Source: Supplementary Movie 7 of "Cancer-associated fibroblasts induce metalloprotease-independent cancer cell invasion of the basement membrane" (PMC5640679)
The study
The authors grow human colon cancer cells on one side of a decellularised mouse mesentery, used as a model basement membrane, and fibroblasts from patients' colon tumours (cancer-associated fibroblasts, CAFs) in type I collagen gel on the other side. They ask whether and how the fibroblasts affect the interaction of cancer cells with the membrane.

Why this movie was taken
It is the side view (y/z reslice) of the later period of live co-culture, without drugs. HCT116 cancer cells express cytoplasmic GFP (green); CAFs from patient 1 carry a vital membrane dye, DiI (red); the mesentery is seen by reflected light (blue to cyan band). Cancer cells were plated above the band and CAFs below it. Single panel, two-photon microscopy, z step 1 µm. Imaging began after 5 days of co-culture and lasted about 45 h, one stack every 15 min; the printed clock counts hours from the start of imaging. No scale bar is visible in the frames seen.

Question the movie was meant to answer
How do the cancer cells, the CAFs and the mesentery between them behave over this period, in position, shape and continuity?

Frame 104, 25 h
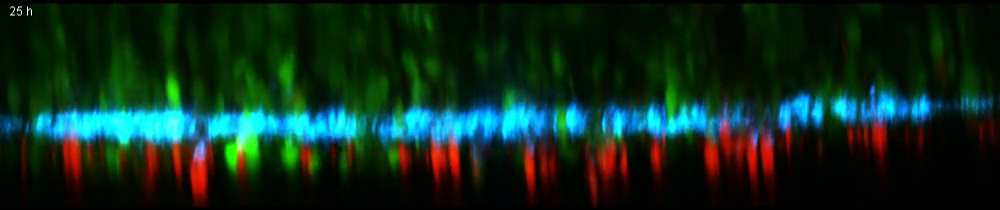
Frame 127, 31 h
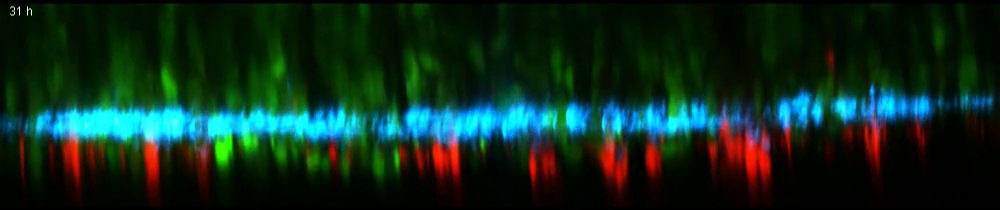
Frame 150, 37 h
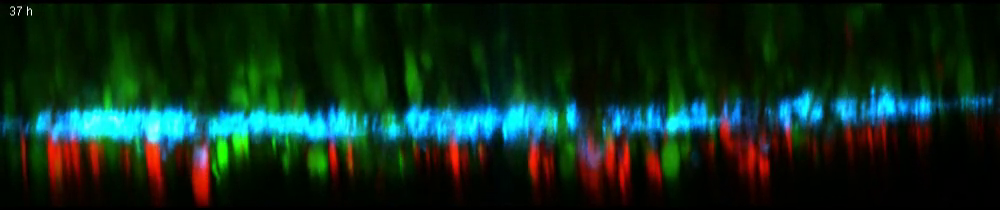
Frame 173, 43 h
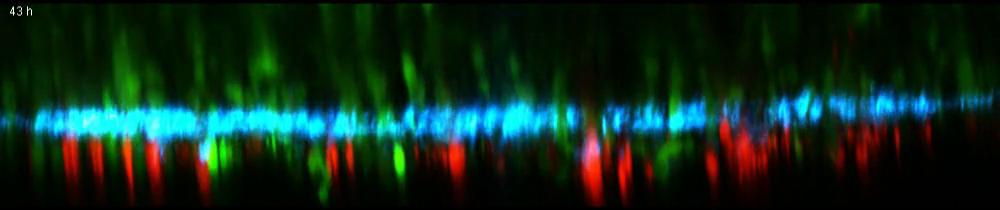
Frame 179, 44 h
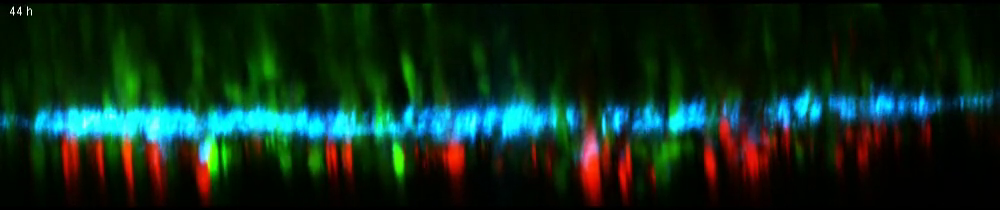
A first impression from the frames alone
A GFP column appears through the edge of a CAF-stretched membrane site and joins the cancer cell below: a possible late crossing. Seen: at about 40 h (frame 163) faint GFP appears at the upper surface of the band, at the lip of the dim stretch. At 41-44 h (frames 168-179) GFP lies within the band at the same lip and runs into the bright GFP profile touching the CAF and its cap. In frames 148-153 this lip shows little GFP. The notes call no crossing here and say that cancer cells do not fill the new openings. Inference: a cancer cell may be using the rim of a CAF-made opening, either moving down or extending upward from below. If so, this is the closest link in the movie between a CAF pull and cancer-cell passage. Axial blur of the bright cell below, or a neighbour outside the slice, could mimic it.

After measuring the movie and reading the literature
Late tumour-cell crossing beside fibroblast pull not shown
Late in the movie a faint cancer-cell patch sits on top of the membrane and a bright cancer cell already below it slides in beside a pulling fibroblast, but the green between them can be explained by membrane reflection and blur, so a passage through the membrane is not shown.

The question was whether a cancer cell passes through the rim of a membrane site that a CAF is stretching, at 40-44 h. The deciding test, GFP in raw x/y planes through the lip, cannot be run. In this rendered slice the lip columns where the green is strongest (x211-215) are readable at mid-band in only 2 of 17 frames. What follows concerns one event at one site.

Seen: a CAF draws down a cap of mesentery, leaving a dim neck. A dim GFP patch appears on the upper face of the right-hand lip from about frame 163, peaks at 168 and fades. Below, a bright cancer cell touches the CAF and cap. GFP profiles had lain under the membrane, further right, since at least frame 88, and the lower GFP edge reached the lip before the upper patch appeared. So the lower cell need not have come through this lip.

Not shown: the link. The mesentery's reflection fills the green channel too, so I measured green above that expected from blue. Next to the saturated columns, at x207-211, the mid-band is lower than both faces in 17 of 17 frames, while two through-band columns elsewhere show no such minimum in 0 of 17 and 0 of 41 frames. Green low in the band is no stronger than above other lower cells. The neck's reflection also returns in these hours, which adds green by itself.

Several measurements go the other way. With the reflection curve from the thin part of the band, the lip's mid-band excess turns positive in 17 of 17 frames and the neck minimum disappears. Added GFP of 20-30 counts would be missed in many frames. The upper and lower signals step up together at frame 163, as a shared process or a shift of slice would give. I therefore claim a minimum, not a GFP-free layer.

Two separate bodies joined by reflection and blur remain the likeliest reading (about 65%), a thin process is possible (about 22%), slice movement less so (about 10%), and passage of a whole cell here unlikely (about 3%). That the bodies are separate cells, and any role of the CAF, are untested.

The source paper already reports protrusions, translocation from day 6, pulling and gaps; its Fig. 5a seems to show the other pull site of this movie. Figs 1 and 3 and Supplementary Figs 5 and 8 do not show this lip. Nothing general is left as new.

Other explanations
A. A thin process through the lip, from above or from the cell below: about 22%. For: same columns and time, unreadable mid-band in 15 of 17 frames at x211-215, positive mid-band with the thin-band curve. Against: minimum in 17 of 17 frames at x207-211, ordinary tail.
B. Downward passage of a whole cell here in this window: about 3%. Against: the lower cell was there first and no body is seen descending.
C. Cells moving into the slice, or an out-of-plane shift near frame 163, as sole cause: about 10%. For: both signals step together. Against: in-plane drift is at most 0.2 px; out-of-plane shift cannot be measured.

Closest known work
PMC5640679 (opened): nearest; same movie, reports pulling, gaps, protrusions and translocation, and proposes passage through gaps. Left as new: only this one lip, where passage is not shown.
PMC10605924 (opened, passages): cancer cells send protrusions through BM perforations and squeeze through, without CAFs.
PMC6342997 (opened, passages): cancer cells migrate on fibroblast protrusions in collagen; no membrane crossing.
PMC9498339 and PMC4782997 (abstracts only, not opened): BM perforations by cancer cells; CAF tracks followed by carcinoma cells.

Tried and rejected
Raw green as GFP: dominated by reflection. Lip as a whole (x204-212): +25 residual in frames 162-176, placed mainly at the two faces by depth. Column x176-186 as positive control: mid-band saturated, replaced by x558 and x262-268. Wrong location tried for the second pull site, x408-464, then redone. Correlations between signals: trends only, not used as proof either way. Absolute "GFP-free layer": dropped, because the zero level changes with the reflection curve; only the minimum is kept. First run of the recheck returned no output; in the second, the count of other lower cells with an upper patch did not print and is not used. Movies 3, 5, 6: not registered.

